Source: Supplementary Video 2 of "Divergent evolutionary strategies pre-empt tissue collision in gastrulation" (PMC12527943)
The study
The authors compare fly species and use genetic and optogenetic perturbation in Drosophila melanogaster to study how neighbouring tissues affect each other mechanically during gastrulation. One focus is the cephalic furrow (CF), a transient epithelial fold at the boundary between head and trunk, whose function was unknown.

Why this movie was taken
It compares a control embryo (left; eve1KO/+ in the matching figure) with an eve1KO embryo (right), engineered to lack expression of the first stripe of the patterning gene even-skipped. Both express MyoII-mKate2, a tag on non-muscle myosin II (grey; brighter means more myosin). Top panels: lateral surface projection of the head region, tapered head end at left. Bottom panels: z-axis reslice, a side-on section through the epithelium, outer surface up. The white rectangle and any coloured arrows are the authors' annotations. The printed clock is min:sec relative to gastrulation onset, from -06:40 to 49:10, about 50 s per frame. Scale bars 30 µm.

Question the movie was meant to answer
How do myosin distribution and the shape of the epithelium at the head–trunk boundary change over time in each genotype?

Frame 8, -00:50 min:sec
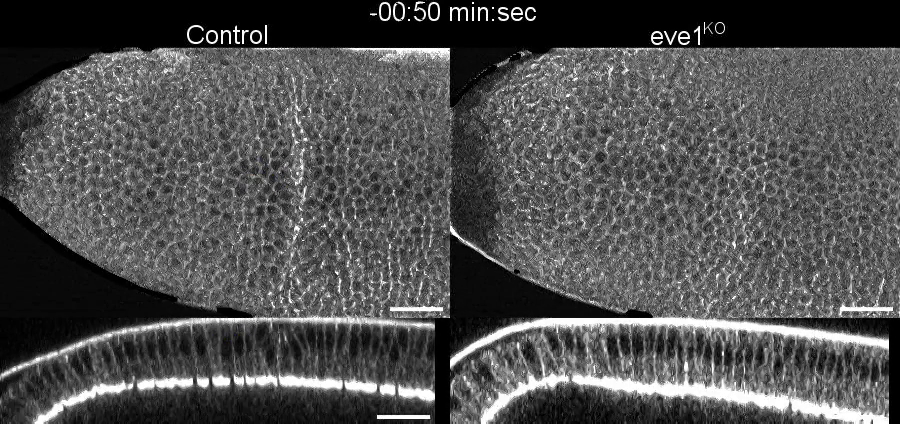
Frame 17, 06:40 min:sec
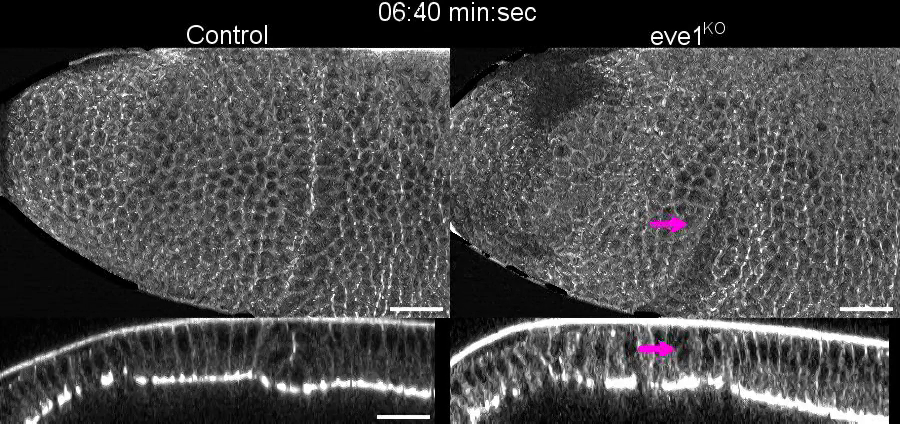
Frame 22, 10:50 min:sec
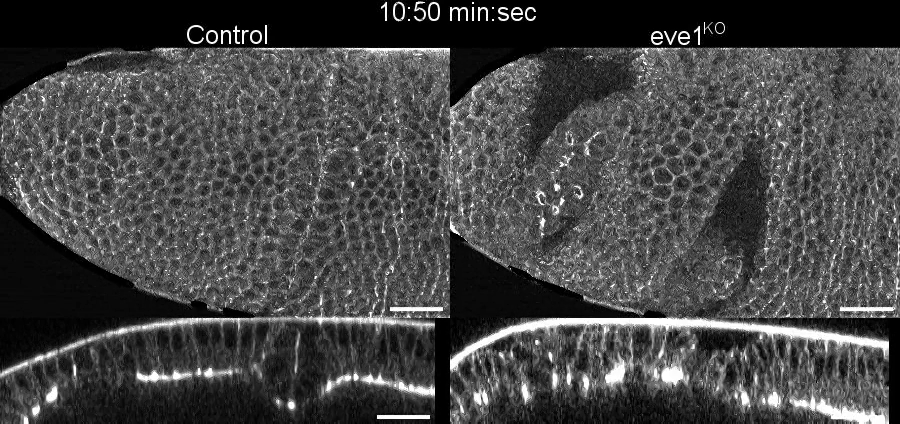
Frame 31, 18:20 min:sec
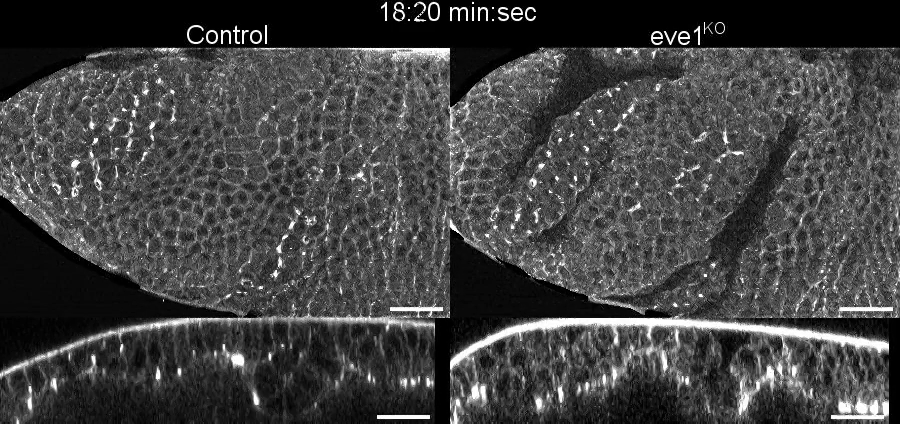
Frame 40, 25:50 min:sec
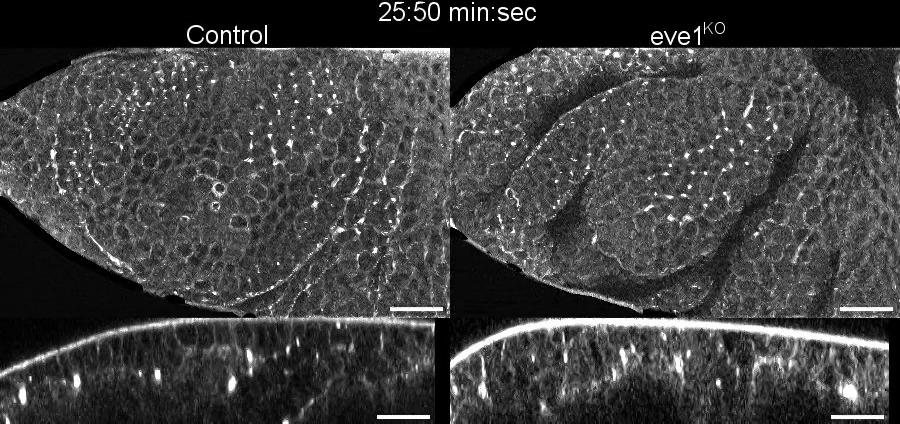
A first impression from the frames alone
The mutant fold starts from the apical side while its base stays nearly level, the reverse of the control and unlike simple buckling. Frames: in the control, the basal surface bulges first (about frames 12-17) under a closed apical surface. In eve1KO, an apical gap opens below the envelope from frame 18 and is a broad wedge by frame 22, but clear basal undulation appears only around frame 25. Established: a sheet that buckles as a whole should shift both surfaces together. Inference: cells under the early wedge probably shorten apicobasally, or flow out of the section plane, before the whole sheet bends. That leaves room for passive thinning, local cell shortening or shear of apices away from the boundary as a first step before buckling.

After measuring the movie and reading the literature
Replacement fold dips outside before its base follows
In the one mutant fly embryo that could be examined in section, the tissue that buckles in place of the normal head fold sinks first as a broad outer hollow; its base stays level only under the head-side third, while under the rest it sinks too from nearly the start.

Fly embryos normally fold at the head-trunk boundary. Without eve stripe 1 that fold fails and the tissue buckles later. The first reader saw the mutant fold begin at the outer (apical) face over a level base until about frame 25, called it the reverse of the control, and doubted simple buckling.

What could not be done comes first: cells cannot be tracked or segmented in 3D here, and there is only one eve1KO section. Everything below is 1 of 1 embryo.

The hollow is real. It opens at frame 18, deepens to frame 25, and matches a dark crease in the surface view. The level base is true of only one third of it. Following the hollow and cutting it in thirds, the head-side base stays at 85-91 px from frame 19 to 25 while height falls from 62 to 42 px. The middle base is flat until frame 22-23, then sinks. The trunk-side base goes from 98 to 108 px or beyond with height unchanged at about 73-75 px. Fixed windows and the basal myosin band agree. Basal relief therefore starts at frames 18-20.

It is not the reverse of the control. The control's internal seam deepens from about 30 to 40-43 px by frames 12-14 over an unchanged base, which sinks only at frames 19-20. The companion paper says normal initiator cells shorten along their height. Both start from the outer side; one is a broad open hollow, the other a narrow closed cleft.

In other genotypes, 0 of 3 sections show a sustained broad hollow over a level base. Two of three do show a small narrow outer dip before or within one frame of the basal bulge, so an outer-side start is not unique to eve1KO. A second eve1KO embryo shows the broad hollow from the surface only.

My reading is a skewed buckle cut by one oblique plane; the crease appeared ventrally before reaching the section. The cause is untested here. Tissue area in the section falls and recovers with the hollow, which would fit material leaving the plane, but the control also loses about 8% against about 14%, so this test is weak. Real brief shortening of head-side cells, or mitotic cells detaching basally, remains possible; tilt is too small.

The source reports the core: abrupt inward movement as a broad indentation, citing this video. The companion calls ectopic clefts loose and asymmetric. The figures opened show no apical-versus-basal timing. What is left is uneven thinning in one embryo: modest interest.

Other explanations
Tests needed and not possible here: 3D membrane segmentation, cell tracking and cell volume, and a second eve1KO section.
1. True transient shortening of head-side cells (about 0.2). For: height loss at all thresholds and in the gap-following window. Against: no tracking, dim basal signal exactly there, n = 1, 0 of 3 other reslices show it.
2. Apical tilt or shear (about 0.05). Measured stripe tilt is about 7-15 deg at x305-325 and small or noisy under the head-side gap; 15 deg shortens a column by under 4%.
3. Artefact, dark low-myosin apices or envelope glare (about 0.05). Against: the surface view shows the same acellular crease.
4. Mitotic cells losing basal attachment, so that the true base is missed. Not separable with a myosin marker; Extended Data Fig. 5a shows buckling onset coinciding with MD2 rounding. May contribute to 1 or mimic it.

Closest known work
PMC12527943 (source, opened): broad, abrupt inward movement in eve1KO, contrasted with gradual CF cell shortening. Differs: no apical/basal timing or height.
PMC12527948 (companion, opened; nearest outside paper): ectopic folds in btd/eve mutants have a 'loose and asymmetric' cleft; mitotic cells lose basal attachment, expand apically and compress neighbours that fold in first; normal initiators shorten apicobasally. Differs: no apical/basal timing for ectopic folds in the passages read.
PMC9187723 (not opened beyond the search extract): embryo-scale buckling in the ventral furrow, a contractile tissue.
Left as new: only the uneven head-side height loss before the base drops, in one embryo.

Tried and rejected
First edge tracer read nuclei as gap; replaced by median-filtered contours with a threshold sweep and a gap-following window. One sweep crashed on scale-bar code and was rerun. Chord-based relief in eve1KO not used because its trunk anchor is clipped. Tilt too small.
Results that went against my first draft: (a) the other movies are not free of apical dips. Opto shows a transient 3-6 px dip at f9-11 (low and mid thresholds), gone by f12-13, before the basal bulge at f15-16. btd RNAi shows 4-6.5 px at f11 (mid-threshold maximum up to then 3.1), with the base going 76 -> 84 px at f12, one 90-s frame later. The high threshold is unreliable in both (dips of 10-15 px where other thresholds show less). InscOE class II shows no apical gap by a check before the bulge at f15, although single windows darkened at f14 in a check. (b) The area drop is not specific to the mutant. Six literature searches found no report of apical/basal timing in these folds.

